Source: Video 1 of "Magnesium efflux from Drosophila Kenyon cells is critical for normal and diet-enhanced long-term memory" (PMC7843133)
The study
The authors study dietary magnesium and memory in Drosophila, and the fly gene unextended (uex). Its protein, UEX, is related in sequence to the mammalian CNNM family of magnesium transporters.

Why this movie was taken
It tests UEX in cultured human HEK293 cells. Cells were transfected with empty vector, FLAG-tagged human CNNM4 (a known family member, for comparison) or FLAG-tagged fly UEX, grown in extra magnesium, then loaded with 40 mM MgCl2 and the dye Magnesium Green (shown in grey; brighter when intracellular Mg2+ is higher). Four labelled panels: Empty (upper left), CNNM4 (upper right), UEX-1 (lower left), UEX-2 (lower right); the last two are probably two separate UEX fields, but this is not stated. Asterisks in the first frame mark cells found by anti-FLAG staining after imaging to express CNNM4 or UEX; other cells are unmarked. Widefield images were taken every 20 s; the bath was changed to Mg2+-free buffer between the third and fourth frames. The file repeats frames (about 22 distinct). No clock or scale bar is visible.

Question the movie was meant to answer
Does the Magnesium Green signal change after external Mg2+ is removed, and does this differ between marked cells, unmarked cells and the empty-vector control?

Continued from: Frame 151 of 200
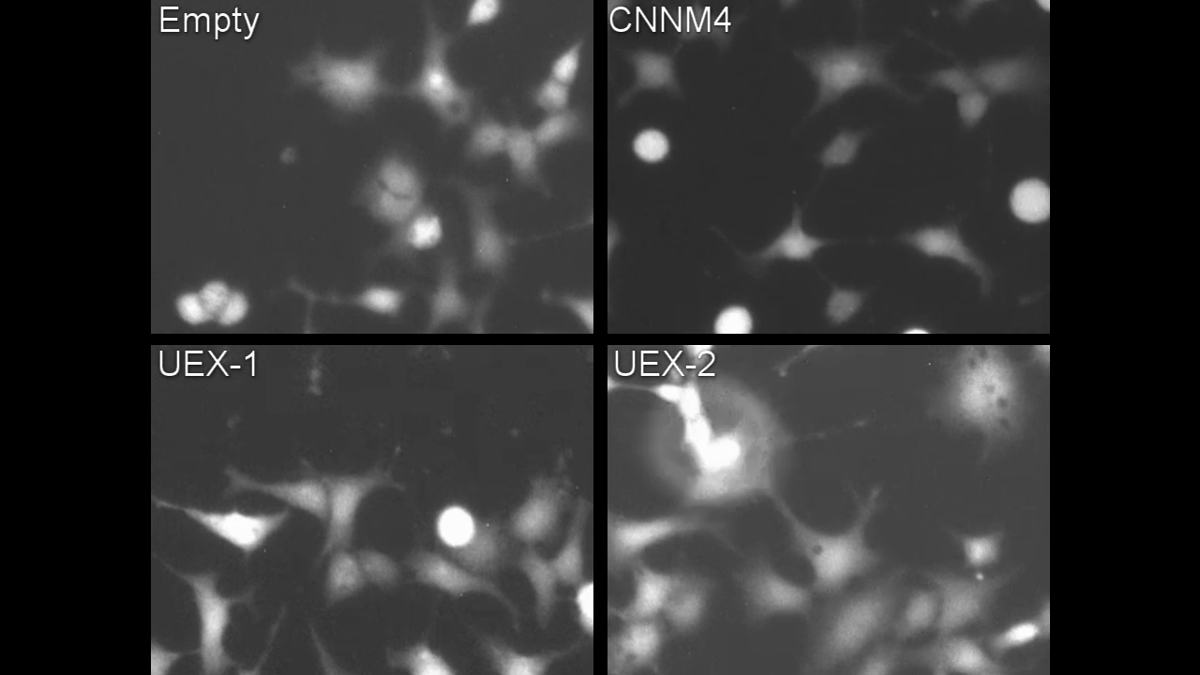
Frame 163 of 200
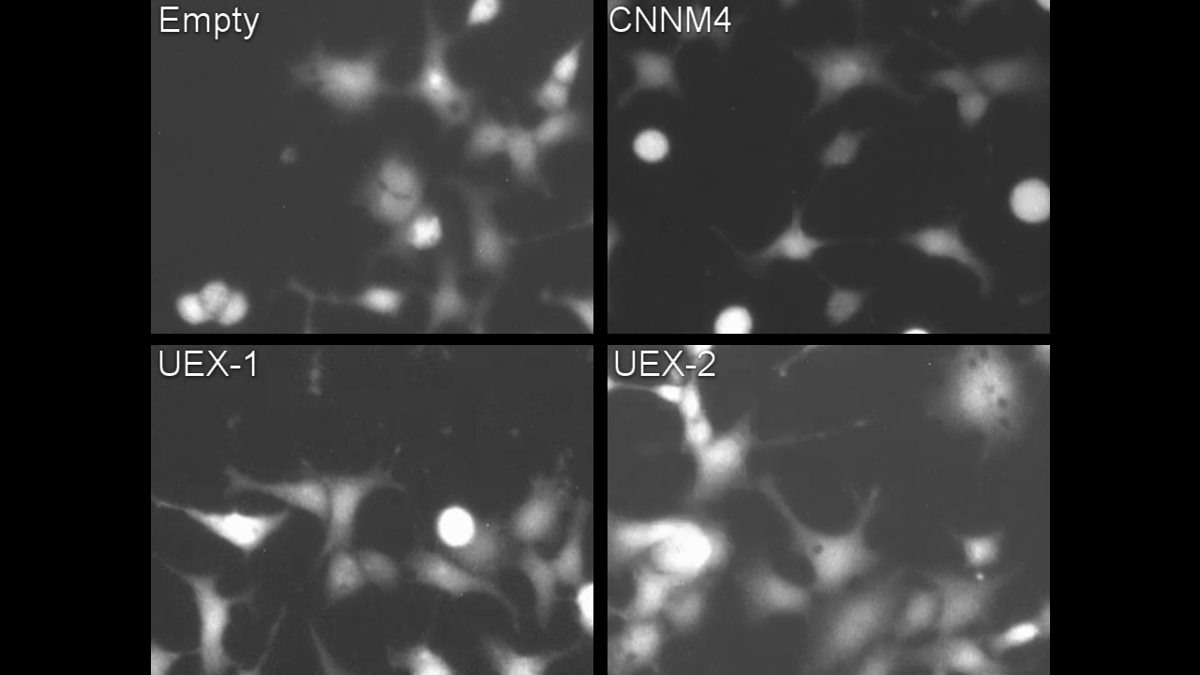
The attached UEX-2 cells did not regain Mg2+: the chain of cells and the bright cell below it are dimmer again, with sharp outlines and processes, now that the haze has left them. A true refilling would have had to reverse within 20 s in a Mg2+-free bath, which is unlikely. A lysed cell should also have left a gap or collapsed, yet every cell in the cluster is still in place.

The loose cell probably moved on and sank, because a compact, saturated body now lies over the elongated cell nearby. Its smaller, sharper outline fits a cell coming closer to the focal plane, and it now hides the Mg2+ signal of the cell beneath it.

The uncovered branched UEX-2 cell with the vacuole holds its signal, as do CNNM4, marked UEX-1 and empty-vector cells. Net Mg2+ loss therefore remains too small to see over this 20 s step.

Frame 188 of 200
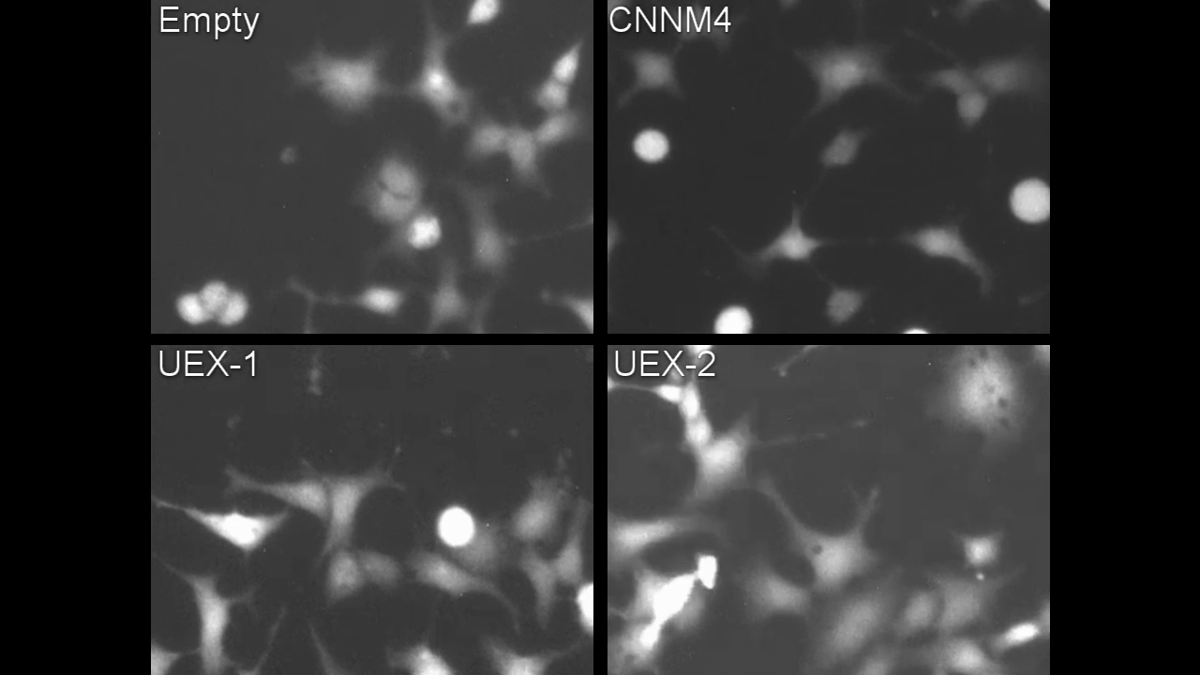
The attached UEX-2 cells still show no sign of regaining Mg2+. The elongated cell that was hidden is uncovered, with its body in place and unsaturated, so its extra brightness came from the loose cell above it. That loose cell now probably lies lower in the cluster, partly over a marked cell and its unmarked neighbours, as a saturated, sharp-edged body. Over the last 20 s its upper knob has stayed almost in place while a second narrow neck and knob appeared at its lower end, so one end may have caught on the cluster while the rest is drawn out or still settling. It could also be joined cells or a shrunken dying one, and its saturated signal says nothing reliable about Mg2+.

Elsewhere, the CNNM4 cells stay at their low plateau, and the branched UEX-2 cell, UEX-1 cells and empty-vector cells hold nearly steady. About four minutes after Mg2+ removal, the lasting result is a fast loss to about 40% of the starting signal in CNNM4 cells and a slower loss to about half in the marked UEX cells, supporting UEX-linked efflux without showing that UEX itself carries Mg2+.

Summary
HEK293 cells balance Mg2+ entry against export, with ATP and other buffers holding most of the ion. In the high-Mg2+ bath (0 to 40 s), cells in all four fields keep a steady Magnesium Green signal, probably because entry replaces what they export. Removing external Mg2+, between 40 and 60 s, exposes the difference. By 60 s the unsaturated CNNM4 cells have fallen to about half their signal, and by 80 s they reach about 40% and then stay there to 300 s. Marked UEX cells lose Mg2+ more slowly, to about 70% by 80 s and roughly half to 60% by 160 s, and then level off. Most unmarked and empty-vector cells hold their signal. The plateau probably means that export is balanced by buffer release or a weakened driving gradient, or that the dye is near its floor. Cells in every condition also shrink slightly after the exchange. A loose cell drifting through the UEX-2 field from about 220 s briefly mimics Mg2+ re-entry.

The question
Largely answered. After Mg2+ removal, Magnesium Green falls in all six marked CNNM4 cells, both marked UEX-1 cells and all six marked UEX-2 cells. By the end, display brightness above background is about 38% of baseline in the unsaturated CNNM4 cells, 48% in UEX-1 and 44-70% in UEX-2 (leaving out one overlaid cell), against averages of about 85-90% in unmarked cells of those fields and 96% in empty-vector cells. The difference between CNNM4 and UEX is mainly speed. Limits are saturated starting signals, which hide early loss, an unmarked UEX-2 cell that falls to about 75%, and a non-ratiometric dye. An earlier study also saw rapid loss with CNNM4 and very little with empty vector [PMC3854942]. The movie supports UEX-linked efflux, not direct transport by UEX; whether CNNMs transport or regulate other transporters is debated [PMC5830416].

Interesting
1. Rounded cells shrink and brighten after the exchange (frame 26 against 126). One in the CNNM4 field loses about 10% of its radius and gains about 17% in brightness, while its total light stays nearly constant. Losing water would concentrate the dye without adding Mg2+. Fairly sure of the change, less of its cause. In an earlier CNNM4 assay 60 mM NaCl replaced the 40 mM MgCl2, which roughly preserves osmolarity [PMC3854942]; whether that was done here is not stated. Test with ratiometric Mag-Fura-2 and a volume dye.

2. CNNM4 and UEX cells stop dimming at fairly similar levels after different times (frames 51, 101 and 188). A common limit, such as buffer release, a failing Na+ gradient or the dye's floor, would explain this. The plateaus are clear, their cause uncertain. Test by calibrating with ionophore and EDTA, and by varying external Na+.

3. New dye-poor spots appear after the buffer change in the large marked UEX-2 cell and an empty-vector cell (frame 76); the larger ones last to the end. They could be swelling vacuoles, or vacuoles revealed as the cell thins, independent of UEX. Moderately sure; focus matters. Test with endosome or lysosome markers and confocal stacks.

